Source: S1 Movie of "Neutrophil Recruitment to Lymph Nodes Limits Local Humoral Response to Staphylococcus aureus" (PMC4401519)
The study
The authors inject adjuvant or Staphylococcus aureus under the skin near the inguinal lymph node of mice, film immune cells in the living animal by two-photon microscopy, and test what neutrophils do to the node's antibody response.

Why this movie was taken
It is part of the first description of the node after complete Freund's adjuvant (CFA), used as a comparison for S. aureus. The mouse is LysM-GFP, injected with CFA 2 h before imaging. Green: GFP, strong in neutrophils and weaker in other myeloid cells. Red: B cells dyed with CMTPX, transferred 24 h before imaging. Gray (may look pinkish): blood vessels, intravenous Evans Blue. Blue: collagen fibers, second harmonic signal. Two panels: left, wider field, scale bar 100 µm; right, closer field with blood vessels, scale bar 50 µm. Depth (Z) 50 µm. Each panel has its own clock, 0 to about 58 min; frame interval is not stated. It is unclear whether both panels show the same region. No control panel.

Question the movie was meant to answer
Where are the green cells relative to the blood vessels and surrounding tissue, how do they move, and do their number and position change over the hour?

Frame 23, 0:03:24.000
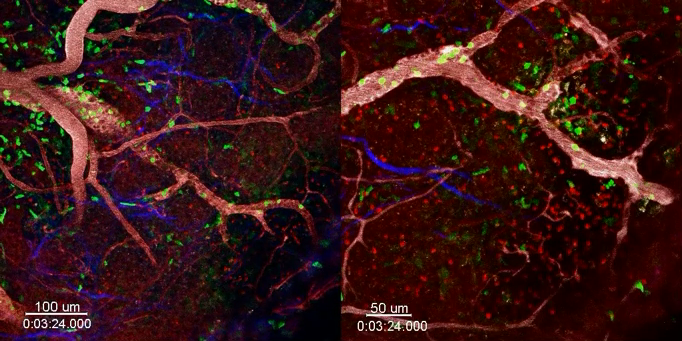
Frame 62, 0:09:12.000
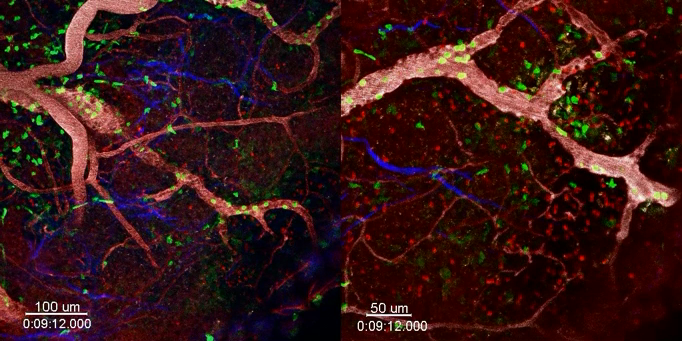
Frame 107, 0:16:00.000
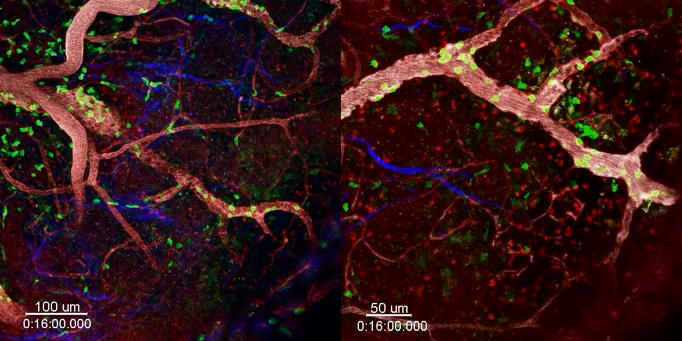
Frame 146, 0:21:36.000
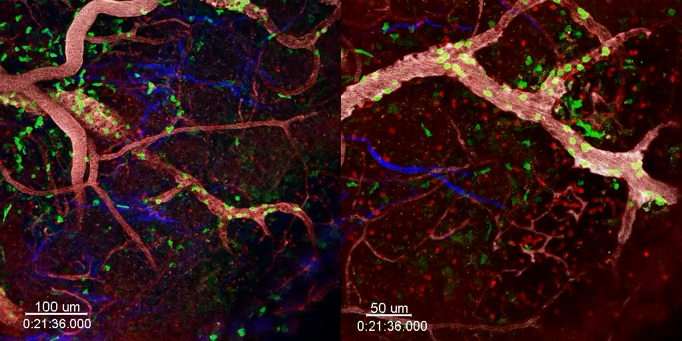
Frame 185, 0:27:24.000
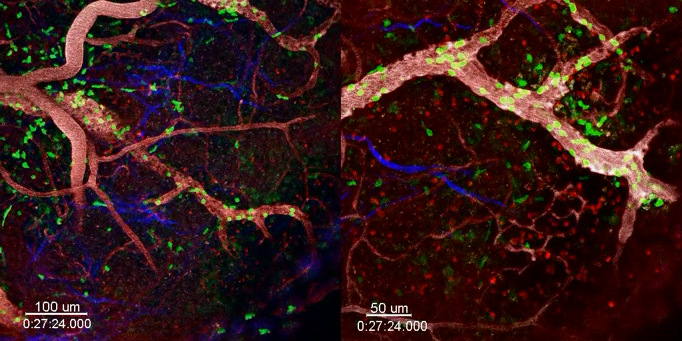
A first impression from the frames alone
A very bright granular cell fades as a neutrophil cluster forms against it. From 0 to about 9 min a compact, very bright object that shows in several channels (probably an autofluorescent or dye-loaded macrophage, or a dying cell) sits a few micrometres from loosely spaced GFP-bright cells. Between about 9 and 12 min it dims to a small, duller remnant. In the same interval the cells draw into one lobed mass, and by 20-22 min an arm of that mass extends toward the remnant. In damaged tissue elsewhere, death of single cells can start neutrophil swarms. The inference is that a single cell dying, lysing or being engulfed may have seeded this cluster about 2 h after adjuvant. A small depth shift, or the cluster covering the object, could also dim it.

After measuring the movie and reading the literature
Bright cell fades slowly beside a neutrophil cluster
One very bright granular body in a mouse lymph node dims slowly while a few neutrophils clump about 25 micrometres away and later nearly touch it, but the other cluster in that field formed on a body that had not dimmed, so a dying cell starting the cluster is not shown.

What cannot be shown comes first. Saying that a dying cell seeded this cluster needs a death dye, a macrophage marker, the raw z-stack and repeats, and none is available. The one internal comparison goes against it: of two persistent extravascular clusters in the closer field, one had a nearby body that dimmed beforehand and one did not.

What is seen: a compact body, bright in every display channel, lies between the main venule and its side branch. Its blue-channel core falls from 140 to 113 by 9-10 min, 76 at 12-14 min and 56 by 30-40 min. The fade starts by 3-5 min, keeps its core size, and has a faster stretch near 10 min, where a step is the best simple fit. Two nearby vessels lose contrast then and recover, and the object partly recovers with them, so focus contributes. Two comparison granules do not fade in the first 14 min, so uniform bleaching is not the whole answer, and that counts for a change specific to this body.

Two or three GFP-bright cells merge at frames 61-70, and one front spreads round a dark space. They lie about 26 um from the body, not a few micrometres. The front advances at 11-12 min and comes within about 5 um at 18-20 min. The mass then stays put and never covers the body. Fading before approach is compatible with the death idea but does not establish it.

At lower right, the second cluster forms on another granular body that kept or gained brightness until the first neutrophil arrived at about 18-20 min. Prior fading is therefore not required.

Do clusters prefer such bodies at all? In the closer field 2 of 2 lie within 10 px of a detected body, with chance probabilities 0.04 and 0.15; in the wider field 0 of 2 do. Only 3 of 32 detected bodies gained a cluster nearby, and the body closest to the pocket cluster is not the bright one. No preference is shown.

The paper does not discuss the body or these clusters; Fig 1E shows both unmarked under a 4 h label, against 2 h in the legend. Fig 2 concerns S. aureus swarms. The nearest opened paper, PMC6881817, already links lymph-node neutrophil swarms to macrophages and macrophage necrosis. What remains is one slowly fading body beside one small cluster, cause untested. Death as the seed: about 10%.

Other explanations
1. Death or lysis of this cell seeded the cluster (about 10%). FOR: decline begins at 3-5 min, before the front moves towards it at 11-12 min; an arm nearly touches it at 18-20 min; two other granules do not fade. AGAINST: no abrupt loss or core dispersal; merging starts about 26 um away; no large swarm; 1 of 2 clusters needs no fading. Untested: no death dye.

2. Neutrophils engulf or strip it (about 5%). AGAINST: much of the loss precedes contact and the core persists.

3. Focus or depth change alone (about 20%). FOR: vessel dip at 10-12 min, drift. AGAINST: vessels recover, the object only partly; half-maximum area does not broaden.

4. Cluster hides the object: excluded in the displayed projection.

5. The cluster is partly one or two cells entering the imaged slab, or one spreading phagocyte, rather than convergence (about 25%, overlaps with the best explanation). FOR: the third patch brightens in place and a cup-like front spreads. Untested without the z-stack.

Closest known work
Nearest: PMC6881817 (opened, passages): in lymph nodes after influenza vaccine, neutrophils enter through HEVs, swarm in association with subcapsular macrophages, and necrotic macrophages/IL-1a are proposed to recruit them. Same: lymph node, macrophage-associated clusters, macrophage death as trigger. Differs: SCS, not perivascular; vaccine, not CFA; molecular tests done. Left as new here: only a description of one slowly fading body near one small perivascular cluster after CFA, with no cause shown.

PMC7372224 (opened): clustering neutrophils signal after contact with necrotic tissue in zebrafish wounds, with a death dye. PMC8298094 (opened): zebrafish swarms form around a pioneer neutrophil; differs, as this body is not a GFP neutrophil. PMC3879961 (Lammermann 2013): could not be opened, known by title and citations. Uderhardt 2019 and Chtanova 2008: seen only as citations.

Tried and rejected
Co-location test, added on checking: the permissive detector found 32 candidate bodies in the closer field, some of them capillary pieces or dim cells; only 3 of 32 gained 40 or more persistent green pixels within 20 px. The body nearest the pocket cluster is a different one at (119,585), not the bright object. The wider field has a different scale and brightness, so its 0 of 2 is not an equal test. My earlier wording that both clusters sit on granular bodies is therefore narrowed.

Peak-following trackers for several comparison granules slid onto vessels and were discarded. Drift-corrected windows A, B and E gain vessel signal after about 16 min and are used only before that; fixed-window object values after 40 min are unreliable. One venule control window missed the vessel. The 10 min step was not taken as lysis because vessel contrast dips there too. Masking by overlying green was rejected. PBS exists only as stills (Fig 1F).

